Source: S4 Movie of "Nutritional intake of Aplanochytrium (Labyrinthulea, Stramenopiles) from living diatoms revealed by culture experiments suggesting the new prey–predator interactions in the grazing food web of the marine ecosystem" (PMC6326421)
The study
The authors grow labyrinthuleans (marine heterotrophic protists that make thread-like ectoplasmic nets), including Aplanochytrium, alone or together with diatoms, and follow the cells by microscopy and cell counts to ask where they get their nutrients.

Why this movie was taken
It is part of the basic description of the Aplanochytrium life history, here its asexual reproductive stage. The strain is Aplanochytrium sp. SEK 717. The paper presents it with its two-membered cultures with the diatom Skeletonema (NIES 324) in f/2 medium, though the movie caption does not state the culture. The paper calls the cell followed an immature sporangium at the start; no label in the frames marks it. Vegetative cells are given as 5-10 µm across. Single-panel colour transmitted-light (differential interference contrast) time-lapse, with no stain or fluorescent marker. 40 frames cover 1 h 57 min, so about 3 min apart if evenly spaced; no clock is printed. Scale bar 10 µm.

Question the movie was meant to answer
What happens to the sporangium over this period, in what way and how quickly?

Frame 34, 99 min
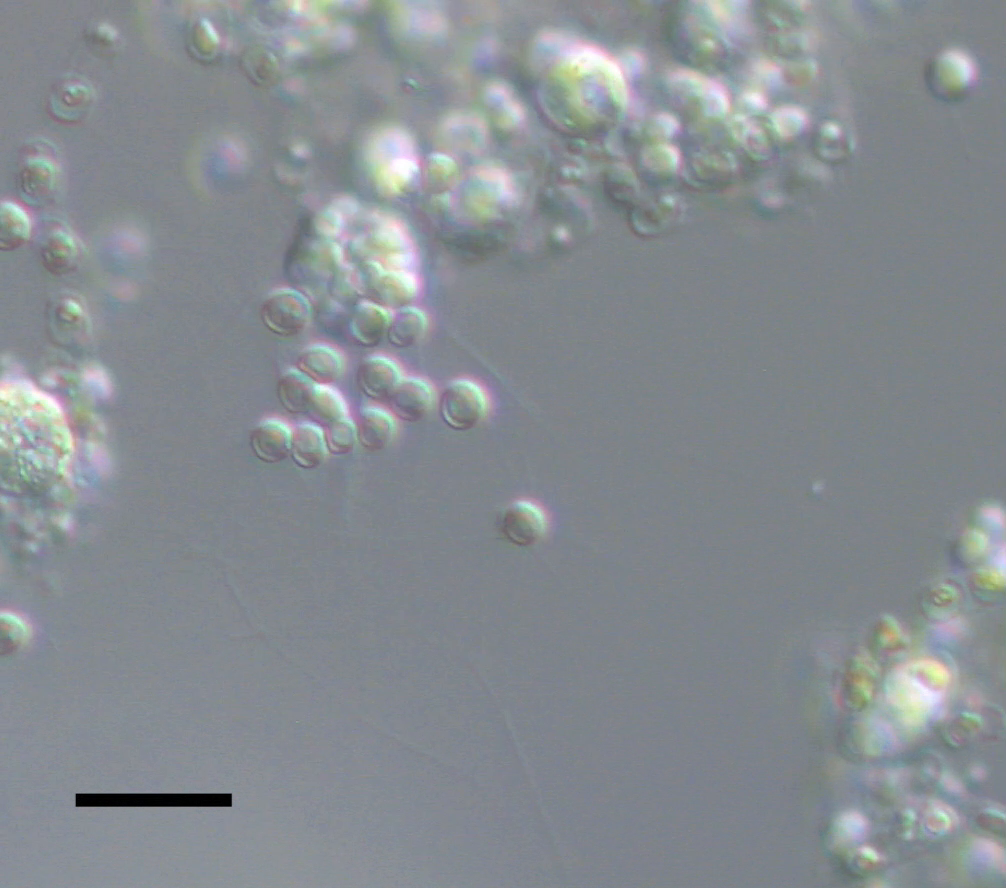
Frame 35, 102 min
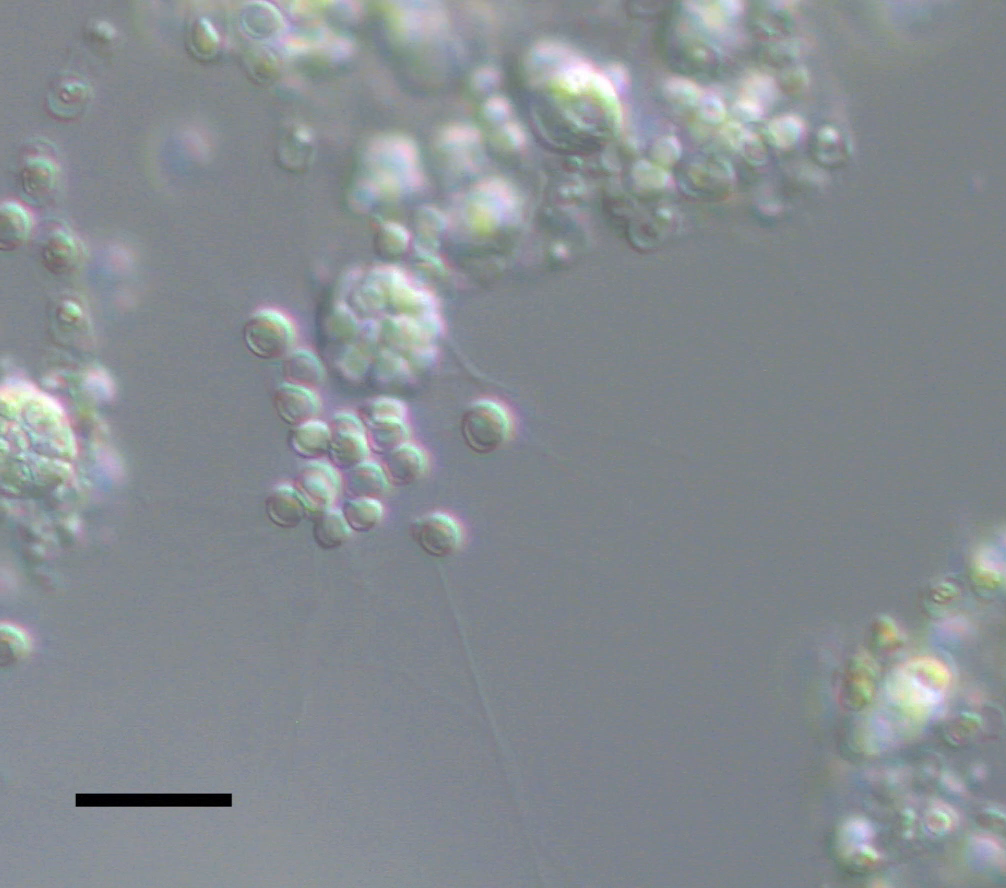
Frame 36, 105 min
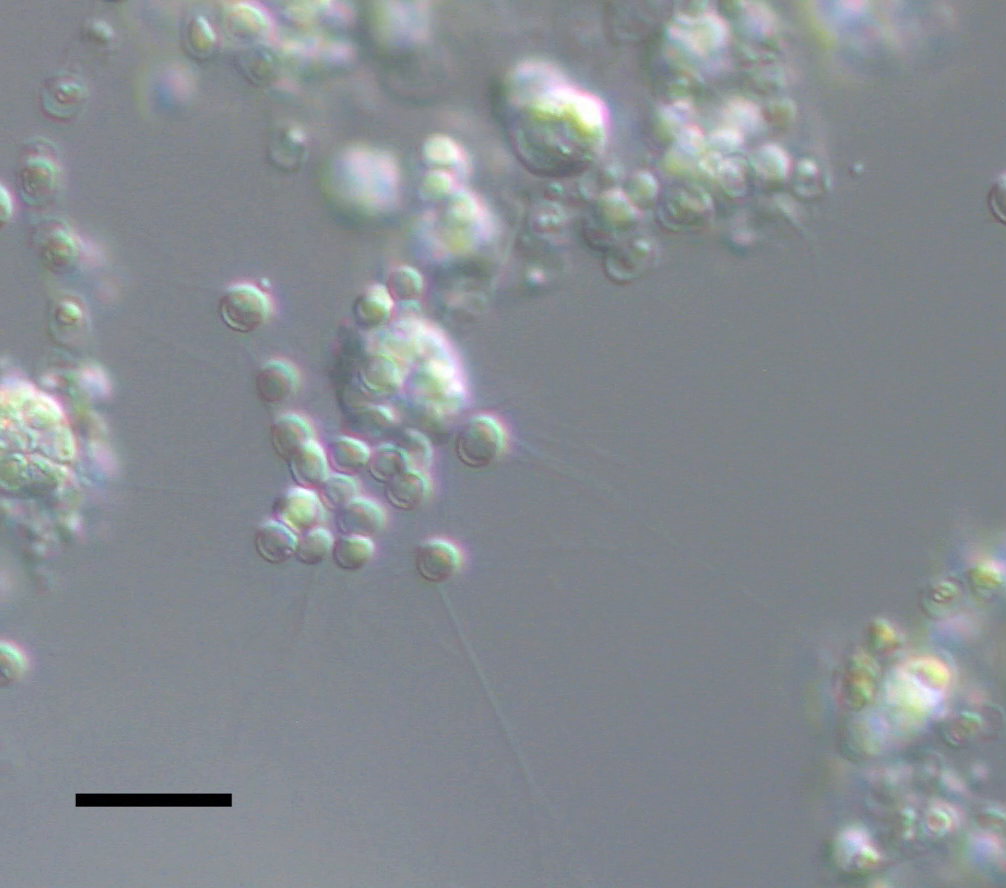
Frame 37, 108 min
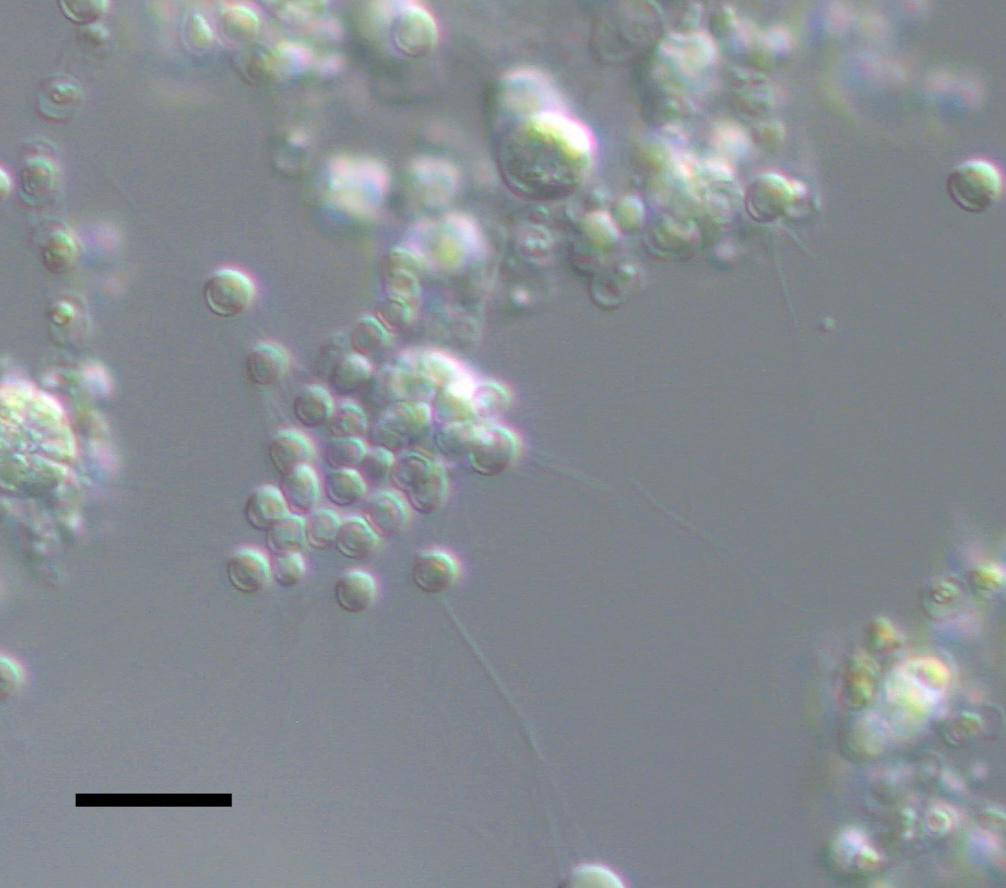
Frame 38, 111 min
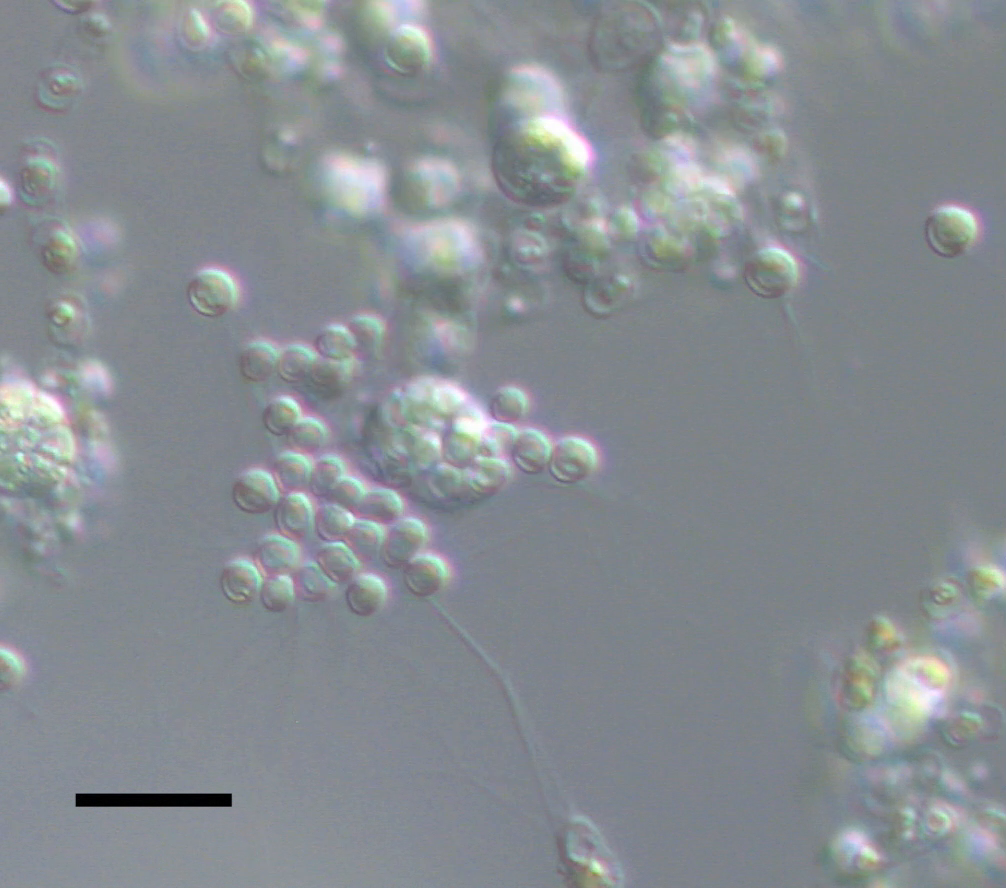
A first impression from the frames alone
An unopened sporangium is carried toward a probable diatom on which the group's threads converge. Seen: the packed sporangium leaves the upper cluster and travels toward the lower edge, covering about 5 µm in its last 3 min. A pigmented body enters there at 108 min, and by 114-117 min several threads from the lone cell and the crowd beside the sporangium meet at it. Known: ectoplasmic nets attach labyrinthulean cells and support gliding. Inference: the net may haul a dividing sporangium to food before its spores disperse, which would place the offspring at prey. A non-gliding reproductive body moved by its neighbours would be an unusual form of collective transport; alternatively the sporangium glides on its own net.

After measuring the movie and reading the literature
Packed sporangium moves out, not clearly toward prey
In one recording, one ball of developing spores leaves its cell clump and travels toward the lower edge, where threads meet on a probable diatom, but what moves it was not tested and nothing measured shows that it is hauled to food.

The deciding tests, cutting or labelling threads and comparing many sporangia with and without diatoms, could not be run. What follows rests on one sporangium in one recording.

Aplanochytrium feeds on diatoms through thread-like ectoplasmic nets, then divides inside a sporangium into gliding spores. The first reader saw a packed sporangium leave its clump and head for a probable diatom where threads met, and suggested that the net hauls it to food.

The movement is real: about 305 pixels between frames 34 and 40, 5 µm of it in the last step by the printed bar. A static cluster shifts 1.2 pixels or less per frame. The pigmented body enters at frame 37, looks emptied one frame later, and receives several strands by 39-40.

The proposed cause is not supported. S4 is an enlarged crop of S1, matching frame for frame at r about 0.99. There the sporangium had already moved out 99 pixels over 165 minutes, backed up, and set out again. Mean speed is no higher in the three steps after the body enters than in the three before, a weak test. The thick strand ends on a lone cell; none is resolved to the ball. At a second site, in S3, which is probably another corner of S1, one tracked globe stays within about 4 pixels while a net hooks a diatom.

Several measurements favour hauling. All six steps from frame 34 head within 27 degrees of the body, the last step is among the two largest, and the gap to the lone cell closes. A pigmented rod also lay at the lower edge early in S4, so the earlier movement was not in a field free of diatoms; but the sporangium did not advance toward it in frames 1-20.

Whether it is unopened is unresolved. Fig 4d says about 30 spores were completely released, yet a packed ball remains. Its fitted volume falls by a third, recovers, and ends 22% below frame 29, while cells stream past from the clump. I infer that many free spores came from elsewhere; spores at its right edge may be leaving it.

Fig 4's minutes read as frame indices, and S4's 10 µm bar spans about 21 µm by S1's bar.

The paper pictures the displacement without discussing it; its S1 Fig d-g shows clumps of a related species moving apart with no visible diatoms. Ordinary net-based spreading or pushing is likeliest, at about 55%. What is left as new is one measured track, not a mechanism.

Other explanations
(a) A net hooked on the diatom hauls the ball, directly or through the lone cell: about 20%. For: 6 of 6 late headings, largest last step, ball-to-lone-cell gap closing from about 207 px at frame 35 to 78 px at 40 (hand readings), a diatom rod at the same edge earlier. Against: movement began before, it reversed while the rod was there, no resolved link, no higher mean speed after entry; 1 of 1 globe beside a hooked diatom in S3 stays still, though that globe may not be at the same stage.
(b) Passive push by spores streaming from behind or by the deforming clump: about 18%. For: chains of cells pass over and around the ball (frames 29-38) and the clump edge moves. Against: spores lead as well as trail it.
(c) The ball at 35-40 is another sporangium or a naked spore mass: about 6%. For: large steps at 3 min sampling, volume changes, wrinkled sheets behind it at 37-40. Against: continuous size and dark left rim through 33-35.
(d) Stage drift or focus artefact: under 1%, excluded by static references.

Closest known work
PMC6326421 (opened; source, and the nearest): S1 Fig d-g shows multicellular groups of Aplanochytrium moving apart with nets and no visible diatoms. Same: whole multicellular bodies leave a clump. Differs: another species, no single sporangium followed. Its Fig 2 caption reports nets hauling diatoms toward cells, the opposite direction of transport. Left as new: a measured track of one cleaving sporangium (n = 1) over about 5 h, not its cause.
PMC13685785 (opened for passages): nets adhere to and attract prey. Same: prey-net contact. The passages returned describe no sporangium transport.
PMC12221091 (not opened; search opening only): ectoplasmic network as attachment structure in Aurantiochytrium.
Five searches found nothing on directed sporangium transport; much older labyrinthulean literature is outside the open archive, so this is weak evidence of absence.

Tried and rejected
Stage drift and repeated frames: rejected. A first scale search for S4 inside S1 gave a spurious 0.38 match (r about 0.4) because the S4 template ran past the S1 field; cropped, it gave r = 0.99 at 0.56. One search script returned nothing. Template tracking of the ball loses confidence at S1 frame 281 (r = 0.42), so late positions are by hand. S3's diatom track at frame 124 (r = 0.42) was not used. I first counted S3 as independent; the match to S1 removes that. I first called the field below the sporangium open; the rod at the lower edge in the early S4 frames narrows that.

